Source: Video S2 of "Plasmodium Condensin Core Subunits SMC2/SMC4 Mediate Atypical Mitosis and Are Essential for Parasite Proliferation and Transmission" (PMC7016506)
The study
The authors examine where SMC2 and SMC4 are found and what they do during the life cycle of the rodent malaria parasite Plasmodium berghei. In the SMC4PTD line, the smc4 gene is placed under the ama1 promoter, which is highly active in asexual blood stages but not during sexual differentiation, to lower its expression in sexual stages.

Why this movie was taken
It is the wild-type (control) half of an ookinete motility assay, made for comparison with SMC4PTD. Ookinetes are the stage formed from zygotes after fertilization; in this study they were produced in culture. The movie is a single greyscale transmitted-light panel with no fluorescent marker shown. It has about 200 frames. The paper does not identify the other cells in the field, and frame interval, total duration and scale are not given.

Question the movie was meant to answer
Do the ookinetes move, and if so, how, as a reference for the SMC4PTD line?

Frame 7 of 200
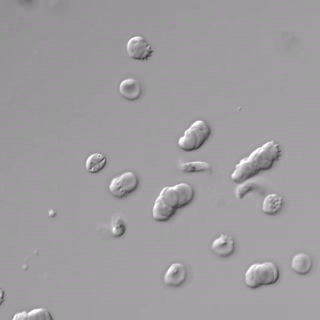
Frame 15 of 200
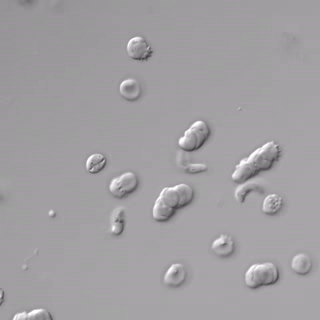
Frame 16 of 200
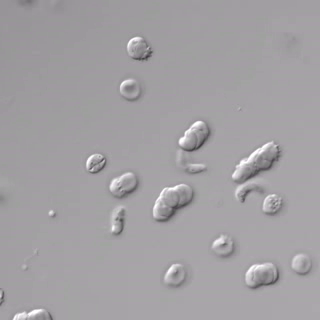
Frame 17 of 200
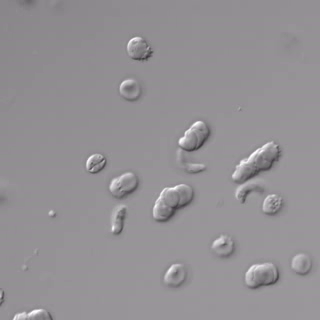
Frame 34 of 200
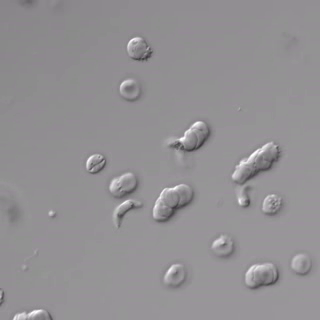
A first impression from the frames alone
Turn direction and side of defocus seem coupled in the same way in all four parasites, so a single shared handedness may be readable. Seen: out-of-focus parts come in two kinds. Some are pale (first ookinete's new arm, frames 12-23; long-stack ookinete, frames 63-148; edge ookinete's arm, frames 126-137). Others are dark, often haloed (first ookinete, 63-131 and 165-182; lone ookinete's new arms, 57, 120-137 and 171-177; edge ookinete, 40-80). Left turns in projection mostly go with a shift from focus to the dark side or from pale back to focus (lone near 12, 52-57, 120-131, 165-177; first near 29-34, 80-90, 165-181; edge 137-148). Right turns mostly go the opposite way (lone 23-34, 80-91, 137-148, 188-200; first 7-15, 143-154, 188-200; edge 86-97 and 126-131; long-stack 54-63 and 120-148). Geometry: on a helix of fixed handedness seen from the side, turns to one side occur while rising and turns to the other while sinking. Inference: if pale and dark mark opposite sides of focus, all four cells share one handedness, which improves on the summary's statement that handedness cannot be read. Whether it is left or right still needs the depth sign and image orientation. Left-handed gliding in gel is known from other work.

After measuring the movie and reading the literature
One ookinete's turns track its blur; others unclear
One of four gliding malaria ookinetes in this movie consistently turns left as it goes dark and blurred and right as it sharpens, which fits the left-handed corkscrew already measured for this parasite, but the other three do not show it reliably and the lighting effect of body direction explains part of it.

Ookinetes of Plasmodium berghei glide through gel along a helix. In a one-plane movie this appears as a zigzag whose parts rise and sink through focus. The reader proposed that left turns always go with a shift toward dark blur and right turns with the reverse, in all four parasites, so that one shared hand can be read.

The tests that would settle this, a focus calibration, a check for image mirroring and 3D stacks, cannot be run on these files. The test that could be run went partly against the claim. In this kind of microscopy a body's shading depends on the direction it points. When the part of darkness predicted by heading was removed, the stated pairing held in only 12 or 17 of 26 large turns in this movie, depending on the measure, and 18 or 21 of 34 over both movies.

Before that control, 18 of 26 turns agreed. The agreement is concentrated in one cell. The lone ookinete agrees in 8 of 8 turns in three path measures and in 6 or 8 of 8 after heading control, though its correlation falls from 0.80 to 0.35. The first ookinete is mixed, 3, 4 and 6 of 9; its late turns all fit in one measure, but only half fit in another. The edge and long-stack cells are not confirmed, 3 of 6 and 1 of 3, although some edge-cell turns fit by eye. Dark and pale blur are both real, but some arms called pale are not. The partner movie's ookinete agreed in 8 of 8 turns at first, but in 2 of 7 with an earlier measure and 6 or 4 of 8 after heading control, so it is not a safe repeat.

What is seen is the pairing in one cell. That dark and pale mark opposite sides of focus, and the absolute hand, are inferences. Ordinary defocus optics would make the pairing left-handed if the image is not mirrored.

The source paper reports only 'normal movement', and neither Figure 6 nor Figure S5 shows a motility or handedness result. Kan and colleagues already measured in 3D that ookinetes are almost exclusively left-handed, and warned that 2D tracks cannot decide this. So a shared hand is likely true from prior work, but this movie does not demonstrate it for four cells. What remains is an unvalidated idea for reading depth from blur.

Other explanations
1. Body heading and DIC shadow make brightness follow direction, and turning then mimics depth change. For: heading fitted on the other cells predicts a turn pairing of r = 0.46 for B (darkness measure) and 0.40 to 0.95 for the mutant-movie segments, and removing heading cuts B from 0.80 to 0.35 and the second mutant-movie segment to -0.29. Against: the same fit predicts r = -0.02 for B's blur-signed depth, where B still scores 8/8 after removal; heading explains only 15-16% of pooled variance; and the pooled fit includes each cell, so it may over-correct. About 0.3 as the main cause in B, higher for the mutant movie.
2. Dark pigment granules carried by the body. Against: dark arms gain halos and lose detail, then regain granules on refocus. About 0.05.
3. No common pairing, chance agreement in one cell. For: 18/26, and r near zero or negative in C and D. Against: B's 8/8 in three path measures. About 0.1.
4. Pairing real but depth sign or image mirrored. Not excluded; affects only the absolute hand.

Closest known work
Nearest: PMC4286792 (Kan et al. 2014), opened. Same species and stage, 3D tracks in Matrigel, 43 of 52 tracks helical, chirality 80.0 +/- 20.8% left-handed, with a left-handed body twist; states that 2D data alone cannot give 3D chirality. Left as new here: only the idea of reading depth from the sign of defocus in a one-plane movie, which is not validated.
PMC3402405, opened: 84% of motile WT ookinetes helical in Matrigel; ookinete handedness not seen in passages read.
PMC8033522, opened: sporozoite helical paths in hydrogel; no ookinete handedness seen in passages read.
PMC5736583, opened: chirality of cell motion from DIC stacks in neurons and Dictyostelium; needs 3D stacks.

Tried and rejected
Centroid turning against whole-mask darkness: works only in B (p = 0.006); A is negative. Hand-read path with raw centreline darkness: mean r 0.08, p = 0.26 with B 8/8 but A 3/9, D 2/6, mutant 2/7; path off-centre and shadow leaking in. Shadow-cancelled darkness: mean r 0.40 over A, B, D and the two mutant segments, but saturates in A and D. Darkness with blur: helps A, not C or D. Heading control: total agreement falls to 18/34 and 21/34 over both movies. Box means contradict some pale labels. The earlier idea that the mutant movie repeats the effect 8/8 was withdrawn as unsafe after a check.

